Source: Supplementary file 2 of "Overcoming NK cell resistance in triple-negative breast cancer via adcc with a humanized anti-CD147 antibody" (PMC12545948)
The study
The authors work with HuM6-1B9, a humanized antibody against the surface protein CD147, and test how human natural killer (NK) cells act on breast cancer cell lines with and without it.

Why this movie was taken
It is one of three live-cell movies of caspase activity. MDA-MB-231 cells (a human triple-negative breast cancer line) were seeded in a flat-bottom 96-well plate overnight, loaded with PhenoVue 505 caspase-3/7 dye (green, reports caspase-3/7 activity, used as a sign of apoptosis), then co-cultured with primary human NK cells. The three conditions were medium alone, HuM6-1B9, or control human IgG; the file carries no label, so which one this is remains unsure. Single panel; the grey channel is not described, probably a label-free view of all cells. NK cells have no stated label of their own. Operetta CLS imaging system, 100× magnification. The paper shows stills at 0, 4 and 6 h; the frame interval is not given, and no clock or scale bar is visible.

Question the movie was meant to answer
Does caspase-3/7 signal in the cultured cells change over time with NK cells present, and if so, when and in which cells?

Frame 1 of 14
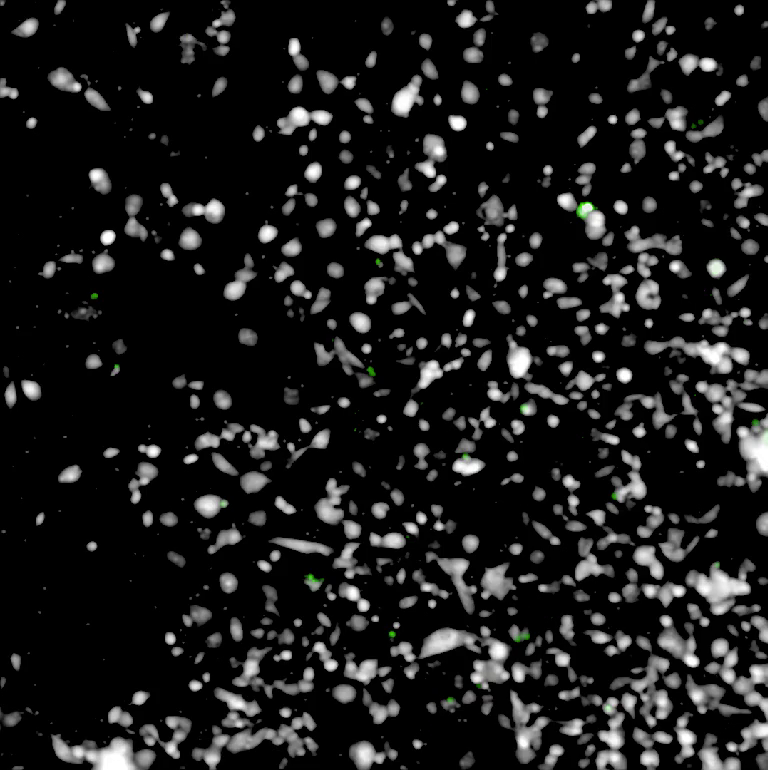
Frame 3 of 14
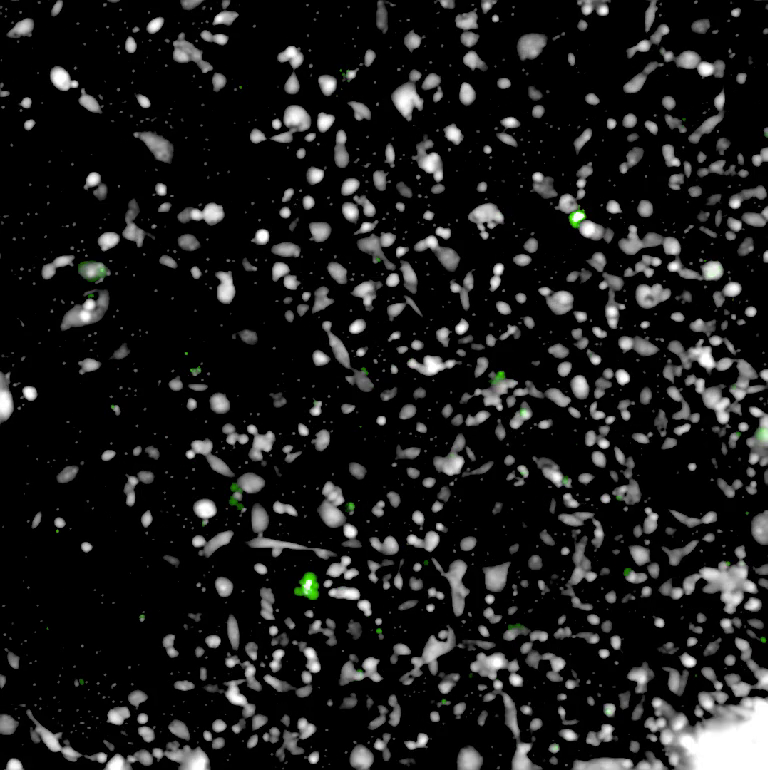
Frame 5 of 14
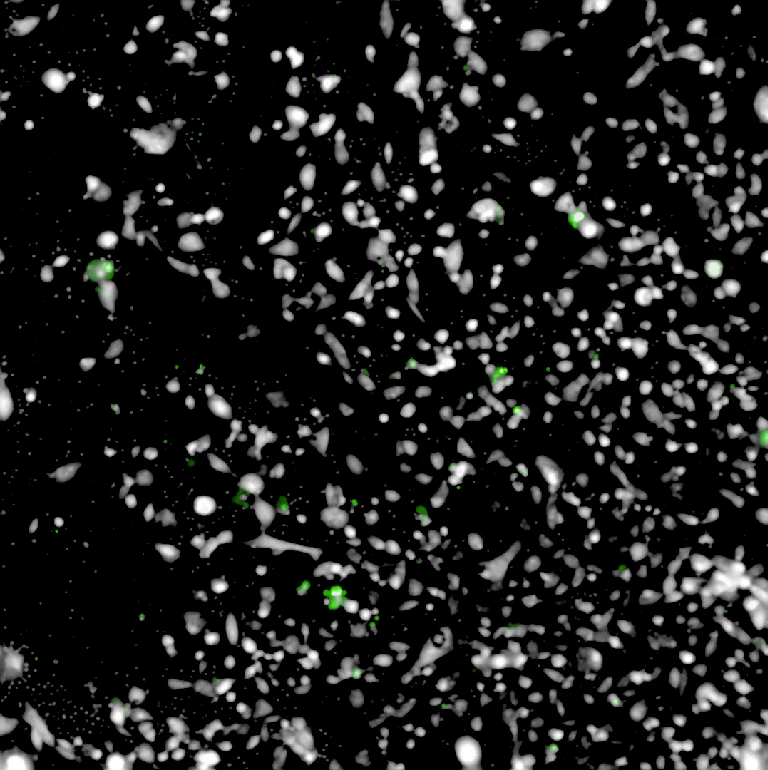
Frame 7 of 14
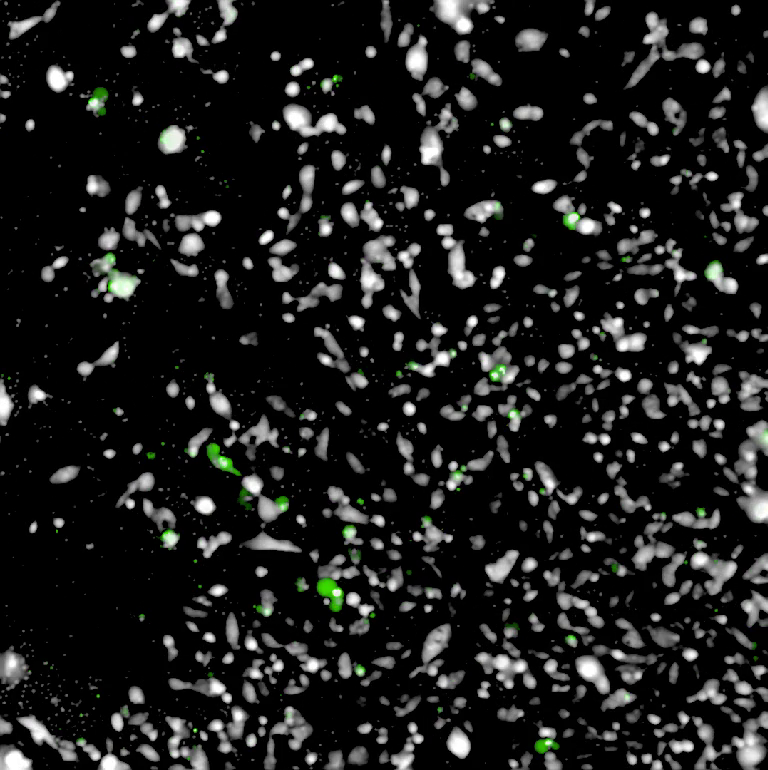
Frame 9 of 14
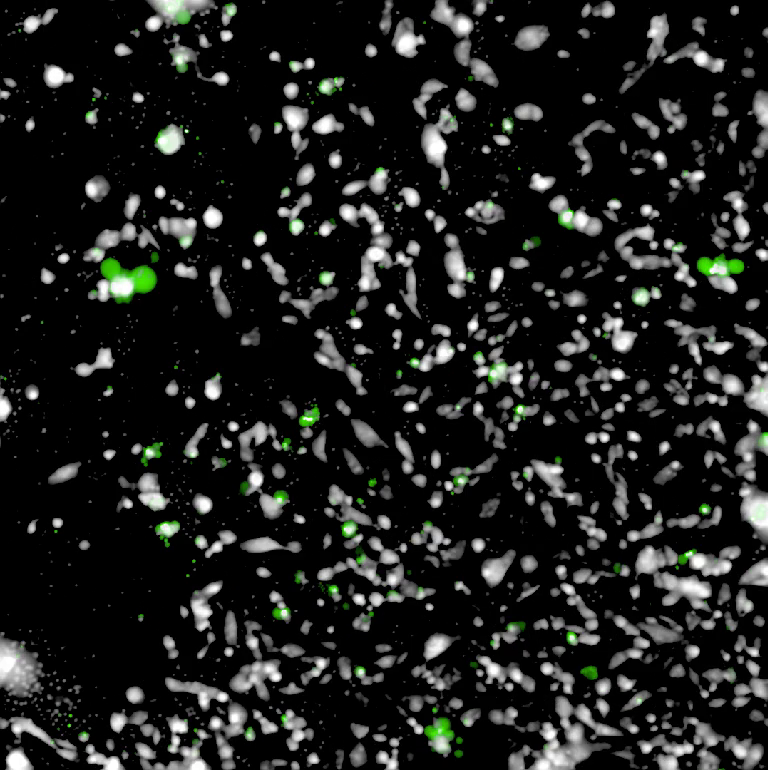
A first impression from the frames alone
Caspase-3/7 activity rises after a short lag and has not levelled off by the end. Positive bodies are few in frames 1 to 5, then increase steadily through frame 13 (about 20 to about 170 by the earlier count), although most cells stay negative. New deaths therefore outpace loss of signal from old ones. A lag followed by steady recruitment fits NK cells finding and killing targets one by one better than a single damaged batch of cells dying together. Fragmentation inflates the count and fading deflates it, so the true death rate is unknown. The condition of this file is unlabelled; linking the rise to HuM6-1B9 is a guess.

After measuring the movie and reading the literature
Cell death climbs after a two-hour delay
In this one film, cells switching on a death enzyme stay few for about two hours, then keep appearing scattered across the field until the end, while the paper's two other films stay low; the paper already plots this curve.

What cannot be tested comes first. This file has no condition label, NK cells are unlabelled, and no NK-free well was filmed. The cause of the rise and one-by-one killing are therefore inferred.

What is seen is clear. Green objects go from 19 to 199 and green area from 725 to 15,315 pixels over frames 1-13, while total cell area barely changes. The rise is present at every threshold. Frame 14 repeats frame 13.

Fragments do not explain it. Merging neighbouring pieces, counting each site at its first positive frame and correcting for area already marked, the rate of new sites is higher in frames 9-11 than in frames 2-5 in 8 of 8 settings. It then shows no consistent further increase: higher in 3, equal in 1 and lower in 4 of 8. The total keeps climbing partly because positive sites persist; few vanish before about frame 10.

Several measurements narrow the first reader's account. The lag is low but not silent, since objects double over frames 1-5. The effect is not stronger in the crowded part: the halves hold 102 and 97 objects, and the densest quarter has the lowest green share.

The paper's two other movies stay low. Merged sites go from 23 to 31 and from 49 to 29, and the corrected new-site rate never exceeds 4.5 per frame after frame 1. File 3 matches the Medium stills. By elimination this file is very probably a HuM6-1B9 well, although the published HuM6-1B9 stills do not obviously show its field and its dose is unknown.

The paper already plots this. Figure 6B shows the lag of about 2 h, a climb to about 9% at 6 h without plateau at 10 µg/mL, and controls near 1%. A separate assay finds that blocking CD16 lowers the killing, and the group earlier reported no direct toxicity of this antibody.

Spread-out onsets speak against one batch dying together. They do not show NK search: a delay between hit and detectable caspase signal would look the same. The spatial test is mixed. Beyond 24 pixels, new positives are placed like random cells, and the test does detect planted clustering. Within 16-24 pixels there is mild clustering, which fragments or local killing could give. Serial antibody-dependent killing has been filmed with labelled NK cells elsewhere. The finding is real, ordinary and already in the source paper; only a one-field onset analysis is added.

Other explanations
1. Fragments and persistence with flat onset: against it, first-positive rate rises in 8 of 8 settings after merging. They still inflate totals. <3% as the whole cause.
2. Dye, light damage or unaided NK killing: both other movies stay low. <3%, given that they are the controls.
3. One damaged batch dying together: onsets spread over frames 6-13. <3%.
4. Lag set by slow caspase execution or dye conversion after an early hit, rather than NK search: cannot be separated without labelled NK contacts. 40-50% that it contributes.
5. Direct antibody killing without NK cells: NK-free well not filmed. The group's earlier paper reports no direct cytotoxic effect on MDA-MB-231 (PMC12015854), and CD16 block reduces killing. <5%.
6. Some green bodies are NK cells: not testable; minor contribution possible.
7. A difference between wells unrelated to antibody: one movie per condition cannot exclude it; the triplicates in Fig. 6B make it unlikely. About 3%.

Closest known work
PMC12545948 (source, opened): the nearest; same experiment and same curve. Left as new: only the site-by-site onset rate, which is a re-analysis of one field.
PMC12015854 (opened): same antibody and cell line, ADCC without direct killing; no caspase time course in the passages read.
PMC8008054 (opened): 6 h filming of labelled NK cells killing anti-CD20-coated targets; first kills about 50 min, or 24 min with afucosylated antibody, and serial killing. Different target and dye, contacts visible.
PMC12250358 (opened): caspase-3/7 in HER2+ breast cancer cells during trastuzumab NK killing, one 3 h time point.
Searches in checks gave nothing closer.

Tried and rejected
Rejected as the whole explanation: threshold choice, global gain, drift, fragment counting, dye drift (other movies low by the same test). Tested and not found: higher green share in dense areas; clustering beyond 24 px, with planted positives detected. Came out against a fully random picture: mild clustering at 16 px. Came out against a silent lag: early new-site rate above both other movies in 6 of 8 settings. Not testable: NK-free wells, NK contacts, dose, replicate movies.

